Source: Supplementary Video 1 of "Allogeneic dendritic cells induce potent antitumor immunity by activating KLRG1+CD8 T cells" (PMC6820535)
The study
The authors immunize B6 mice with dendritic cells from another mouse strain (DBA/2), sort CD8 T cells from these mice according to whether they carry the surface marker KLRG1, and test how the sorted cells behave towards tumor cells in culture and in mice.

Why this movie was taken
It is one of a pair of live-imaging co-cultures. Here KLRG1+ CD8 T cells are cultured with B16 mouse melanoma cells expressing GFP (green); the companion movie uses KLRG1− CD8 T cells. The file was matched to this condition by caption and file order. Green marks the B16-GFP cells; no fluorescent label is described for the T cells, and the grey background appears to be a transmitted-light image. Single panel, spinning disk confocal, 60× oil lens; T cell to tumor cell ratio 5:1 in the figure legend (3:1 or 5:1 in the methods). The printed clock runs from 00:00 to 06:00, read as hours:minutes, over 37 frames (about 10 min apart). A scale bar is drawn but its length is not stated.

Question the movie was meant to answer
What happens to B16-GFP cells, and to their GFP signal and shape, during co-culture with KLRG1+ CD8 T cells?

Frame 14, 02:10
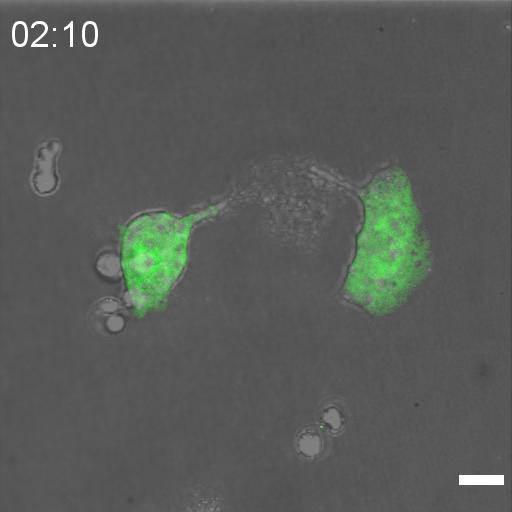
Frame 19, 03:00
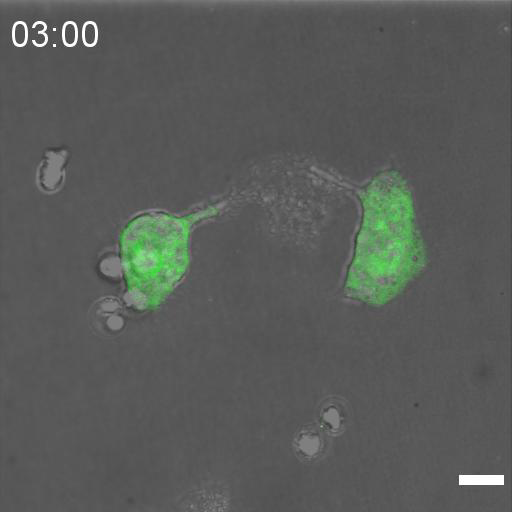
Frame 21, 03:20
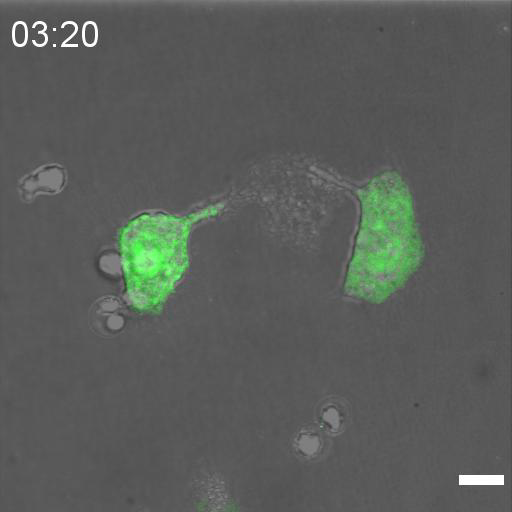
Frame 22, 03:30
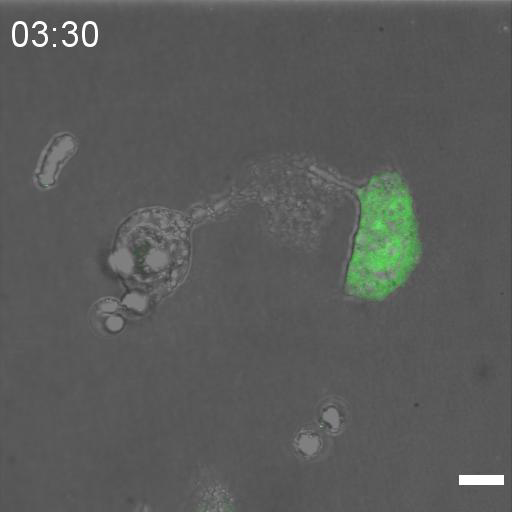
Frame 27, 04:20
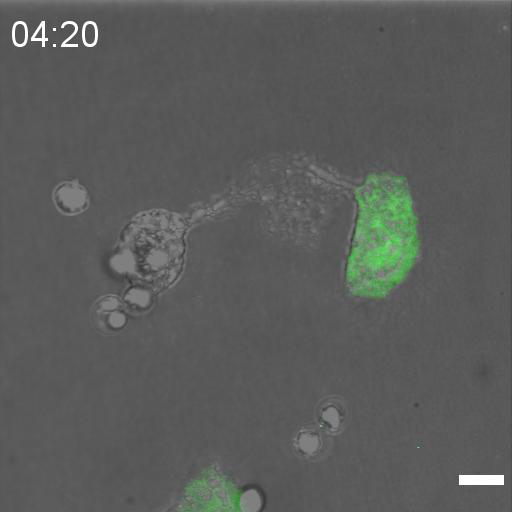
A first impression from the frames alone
A sharp GFP rise in the target within about ten minutes of membrane rupture. Seen: GFP in this cell rises about 40% in the body and more than doubles in the process by 03:20 (values from the notes), the margin becomes scalloped, and nearly all GFP is gone by 03:30. The right cell does not brighten, so a general illumination change is unlikely. Known: new GFP synthesis would add little in ten minutes. Inference: the cell rounds or thickens into the confocal plane, contraction drives cytoplasm into the process, or GFP brightness changes as ions and pH shift through sublytic pores. If pore damage is the cause, the flash would mark the step between first membrane damage and final lysis. The right cell brightened only slightly before it died, so the step is brief, variable or not general.

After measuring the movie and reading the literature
One tumor cell brightened just before GFP loss
One of the two melanoma cells seen to lose their green signal beside killer T cells first became about 40% greener within one ten-minute step; the other did not, and the movie cannot show whether the first cell changed shape, shifted in focus or glowed more.

A flash before killing is not a general feature here: it precedes GFP loss in one of two melanoma cells, and its cause cannot be tested with a movie that appears to be a single plane every ten minutes, with no volume, pH, calcium or membrane-integrity marker.

What is seen is solid for that cell. The left cell, touched by several T cells, shrank in outline and dimmed over three hours (9641 to about 6000 pixels, mean 72 to 60); cells surviving in Video 2 dimmed too, so bleaching may explain that. Between 03:10 and 03:20 its mean rose 35% and its summed in-plane GFP 41%, while its outline grew 4%; by 03:30 the GFP was gone. The core step, x1.39, exceeds all 19 earlier steps in this cell (maximum x1.07) and all 101 in Video 2 (maximum x1.11). The neighbour stayed at x1.01. The doubling in the process sits near the display floor, and the scalloped edge is no more marked than at frames 16 and 19.

The right cell lost GFP between 05:40 and 05:50 after steps of x0.88, x1.06 and x1.09, a recovery rather than a flash. Video 2 has no GFP loss to test.

The likeliest cause, inferred, is that the cell condensed, contracted or thickened into the slice. Dim, thin parts gained proportionally most, x1.78 against x1.26 in the brightest, even with unbiased binning. The paper's EL4 data implicate FasL and granzyme B, routes in which shrinkage is expected. Several measurements go against this: the outline did not shrink, the rim/core ratio was unchanged, and a rounding mitotic cell in Video 2 brightened only 13% while its area fell 42%. A focus shift of this cell alone remains possible. Its transmitted-light match dipped from 0.91 to 0.86 and that of the flanking T cell from 0.98 to 0.92, although the T cell's sharpness held and other static objects were steady. A little green also appeared in a cell entering at the bottom edge. Brighter GFP through early pores is not excluded, but would need a previously acid cytosol (inference).

The paper neither mentions nor plots the event; Figure 5a jumps from 03:00 to 04:30, and the supplement concerns other experiments. The nearest work opened shows sublethal perforin damage in B16 cells attacked by T cells, and warns that focus drift alters GFP intensity; pyroptosis work shows volume change minutes before rupture. What is left as new is one unexplained brightening. Rapid image volumes with a reference dye, over many deaths, would settle it.

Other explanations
1) Local focus or height shift of this cell alone: about 25%. For: apparently one plane; PMC8410835 normalized GFP because mild focus drift affects it; the T cell on the left flank matches its previous frame slightly less (0.98 to 0.92), the left cell's transmitted-light match falls 0.91 to 0.86 and its sharpness reads highest (7.67 to 8.77), both contaminated by green compression. Against: that T cell's sharpness is unchanged (4.41 to 4.34), as are the adjacent T-cell pair (match 0.96), bottom pair (0.98) and ghost process (0.95); GFP edge gradient/mean rises only 0.183 to 0.203, core falls 0.089 to 0.076.
2) More light per GFP molecule through pH or ions after early pores: about 12%. For: widespread rise including the nuclear region (72 to 102). Against: EGFP is near its bright plateau at neutral pH, so +40% needs a previously acid cytosol (established knowledge, inference); a pure gain would be uniform, but it is edge-weighted unless black level explains that. No probe, so untested.
3) Illumination, exposure or display artefact: about 5%. For: the bottom-edge cell also shows slight green in frame 21 (8 to 57 to 24, in hundreds). Against: its edge moves in and out of view; right cell x1.01 and background flat.
4) New GFP synthesis or transfer: about 1%.
5) Unidentified: about 7%.

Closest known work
Nearest, opened (passages): PMC8410835: CTL on B16F10/OVA, perforin-dependent Ca2+ events and reversible NLS-GFP leakage. Same target line and sublethal membrane damage; differs in reporting calcium and GFP redistribution, and it warns that focus drift alters GFP. Left as new: one whole-cell rise of cytosolic GFP just before its loss, cause unknown.
PMC6294780 (opened, passages): macrophage pyroptosis, volume up to +50% from about 13 min before rupture; same time scale, but swelling, no cytosolic GFP.
PMC6100089 (opened, passages): GFP intensity not significantly different between live and apoptotic A549 cells by flow cytometry; speaks against a general lasting brightening, but could miss a brief one.
PMC7681101 (opened, passages): CTL killing of B16 with caspase-3/Ca2+ FRET; no such flash in passages read.
PMC5814191 (opened, passages): CTL killing of keratinocytes every 12 min, including Fas; no cytosolic target GFP.
PMC12697764 (opened, passages): apoptosis to secondary necrosis; no GFP trace in passages read.
PMC7644884, PMC3430301 (search abstracts only): apoptotic shrinkage; same candidate cause, other readout.

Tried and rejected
Global brightness change: right cell and background flat. Saturation: 2% clipping would hide, not make, a rise. Noise: maximum earlier step x1.07, Video 2 x1.11. Whole-stage focus drift: static objects unchanged. Ordinary rounding: Video 2 mitosis gave only +13%. Regression to the mean as the source of the edge-weighted gain: it persists with independent binning. New scalloping and a right-cell flash: not supported. Not rejected: local focus shift. Searches gave no report of this step in titles and abstracts; a limited search.

